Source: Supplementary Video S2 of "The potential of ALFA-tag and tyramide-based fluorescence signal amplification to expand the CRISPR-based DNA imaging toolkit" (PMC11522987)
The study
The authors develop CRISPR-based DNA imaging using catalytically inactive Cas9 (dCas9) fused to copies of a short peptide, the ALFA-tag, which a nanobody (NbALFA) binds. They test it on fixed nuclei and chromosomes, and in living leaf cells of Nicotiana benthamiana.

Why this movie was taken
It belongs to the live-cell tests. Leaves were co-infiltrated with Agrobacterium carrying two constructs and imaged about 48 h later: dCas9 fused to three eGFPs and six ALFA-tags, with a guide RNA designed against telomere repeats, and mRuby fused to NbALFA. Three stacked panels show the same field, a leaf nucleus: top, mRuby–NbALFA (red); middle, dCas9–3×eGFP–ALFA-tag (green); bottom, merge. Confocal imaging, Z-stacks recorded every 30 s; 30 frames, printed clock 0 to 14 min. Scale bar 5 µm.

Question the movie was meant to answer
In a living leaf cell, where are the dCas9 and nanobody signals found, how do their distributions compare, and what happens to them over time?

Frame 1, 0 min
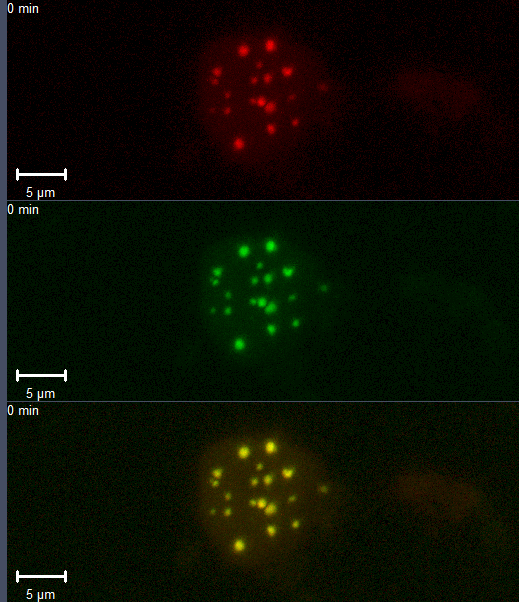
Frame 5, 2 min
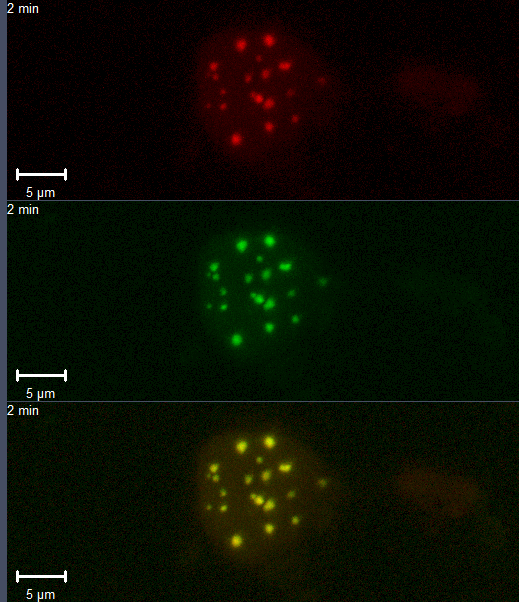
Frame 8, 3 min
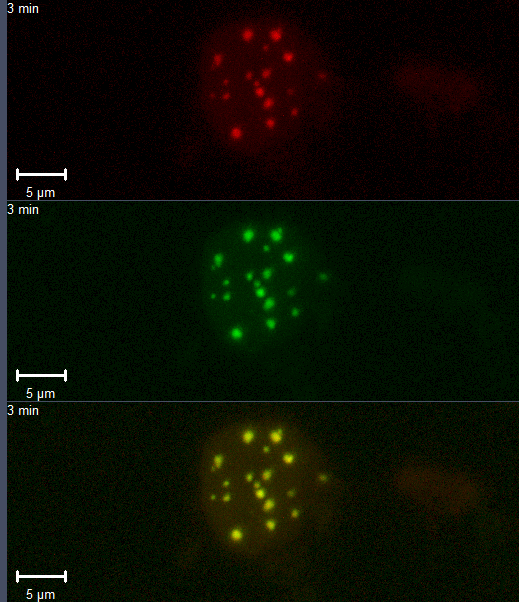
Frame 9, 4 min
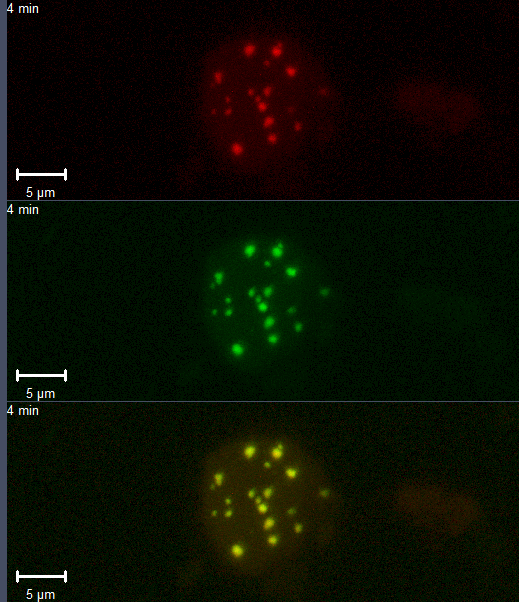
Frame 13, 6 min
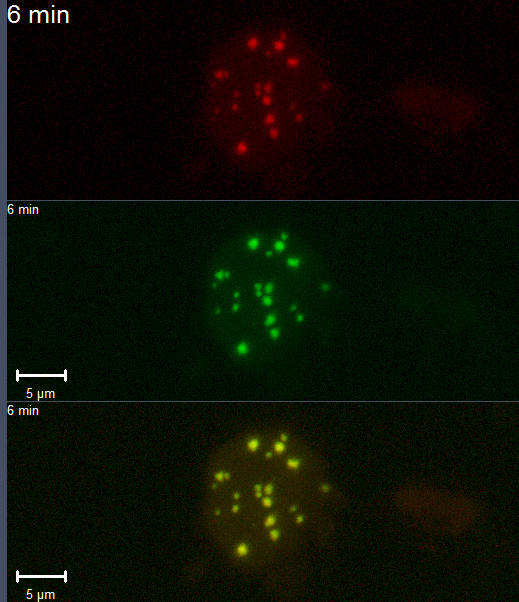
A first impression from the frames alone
The nucleus travels about 3 µm through its cell, a movement hidden by three backward field jumps. The notes and summary say the nucleus rolls 'without large relocation'. In the field it does look nearly stationary: the lowest bright telomere starts and ends at almost the same height. But the outside patch ends roughly 2.9 µm lower, nearly all of it in the three single-step jumps ending at frames 9, 20 and 24. Relative to the patch, I estimate by eye that the lowest bright telomere moves steadily toward the top by about 3 µm, about 0.2 µm per minute, and the top ones by up to about 5 µm. The slow, one-directional advance broken by jumps the opposite way looks like a sawtooth. The jumps may be recentring of the stage or leaf slippage (inference). If the patch is a fair reference, this is sustained nuclear migration.

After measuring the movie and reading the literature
Leaf nucleus travels while camera field is re-set
In one movie, a leaf-cell nucleus that seems to stay in place moves about 3.6 µm past its surroundings in 14.5 minutes, hidden because the whole picture jumps back three times, probably through recentring.

What cannot be tested comes first: the movie has no cell-wall marker, no raw stack and no acquisition log. Motion in depth, motion relative to the wall and the origin of the jumps therefore stay open.

What is seen concerns one nucleus, which seems to roll on the spot. I tracked the faint patch to its right and outlined the nucleus in both channels. The patch ends 26 px (2.6 µm) lower; three single-step jumps, into frames 9, 20 and 24, contribute 37 px, and between them it creeps 11 px the other way. The nucleus ends near its starting height, but relative to the patch its outline rises 2.7-3.0 µm and moves 1.8-2.1 µm to the right, about 3.6 µm in all. The first reader missed the sideways part. The lowest bright telomere rises 2.9 µm and a top one 4.7 µm, as expected if the nucleus both rolls and travels.

Is the patch a fair reference? A faint streak on the other side of the field agrees with it in height within 1 px over frames 5-30, and within 3 px in frames 1-4, near the time stamp. Against the streak the nucleus rises 3.1 µm and moves 2.2 µm right. So 2 of 2 references agree. Some findings count against a simple picture: a blob beside the nucleus shares its rightward motion, and the patch brightens and sharpens, so depth or content may be changing.

The travel is not steady. Nucleus and patch drift together for about 2.5 min, then separate, averaging 0.24 µm/min vertically and slowing at the end. In Video S1 the nucleus stays within about 0.2 µm per axis and nothing jumps. Thus 1 of 2 nuclei moved.

The jumps affect nucleus and patch alike, run along one axis and are roughly 2, 1 and 1 µm. Each occurs when the nucleus is close to the top of the field, although it was similarly close in frames 17-18 without a jump. Recentring is likely but inferred.

The paper's passages, Fig. 4 and supplements I checked report no nuclear motion or recentring. The behaviour is ordinary: the nearest paper I opened, PMC5599988, registered telomeres in the same tissue to remove nuclear translation and rotation, as did PMC7468473, and regulated nuclear movement in leaf cells is known. What remains is practical: positions from this movie need an outside reference. No cause was tested.

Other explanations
1. The patch moves, not the nucleus: streak agrees with it. About 4%.
2. Roll or shape change only: would shift telomeres; yet the outline moves 2.7-3.0 µm and green area changes under 5%. Rolling explains the telomere spread. About 4% as sole cause.
3. Tilt or depth change of the leaf piece with references at another depth: the patch brightens and sharpens, which fits some depth change; no 3D data to exclude it. About 5%.
4. Jumps are leaf slippage: 20-25%; relative displacement is unaffected because everything jumps together.
5. Bleaching or threshold: both channels, six thresholds agree. Negligible.

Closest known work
Nearest, PMC5599988 (passages opened): same tissue and dCas9 telomere imaging; 12 nuclei registered to remove nuclear translations and rotations. Left as new: only a displacement figure against outside references for one nucleus, and the warning about the jumps in this movie.
PMC7468473 (passages opened): says global movements of nuclei must be computationally eliminated; 5 nuclei.
PMC4911103 (passages opened): light-driven nuclear movement in Arabidopsis leaf cells; other species, controlled light, hours.
PMC13680970 (passages opened): cites myosin XI-I/WIT driving nuclear migration (Tamura 2013, not opened).
PMC13596882 (abstract opening only): root-hair nuclear migration.

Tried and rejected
First streak search locked onto the time stamp; redone with it masked. Automatic telomere tracking kept 10 tracks, possibly with swaps, so it is not used for displacement; the mean slope is only supporting. In-plane rotation leaves 9 px residual at frame 30. The lower-left blob was lost in the last segments.

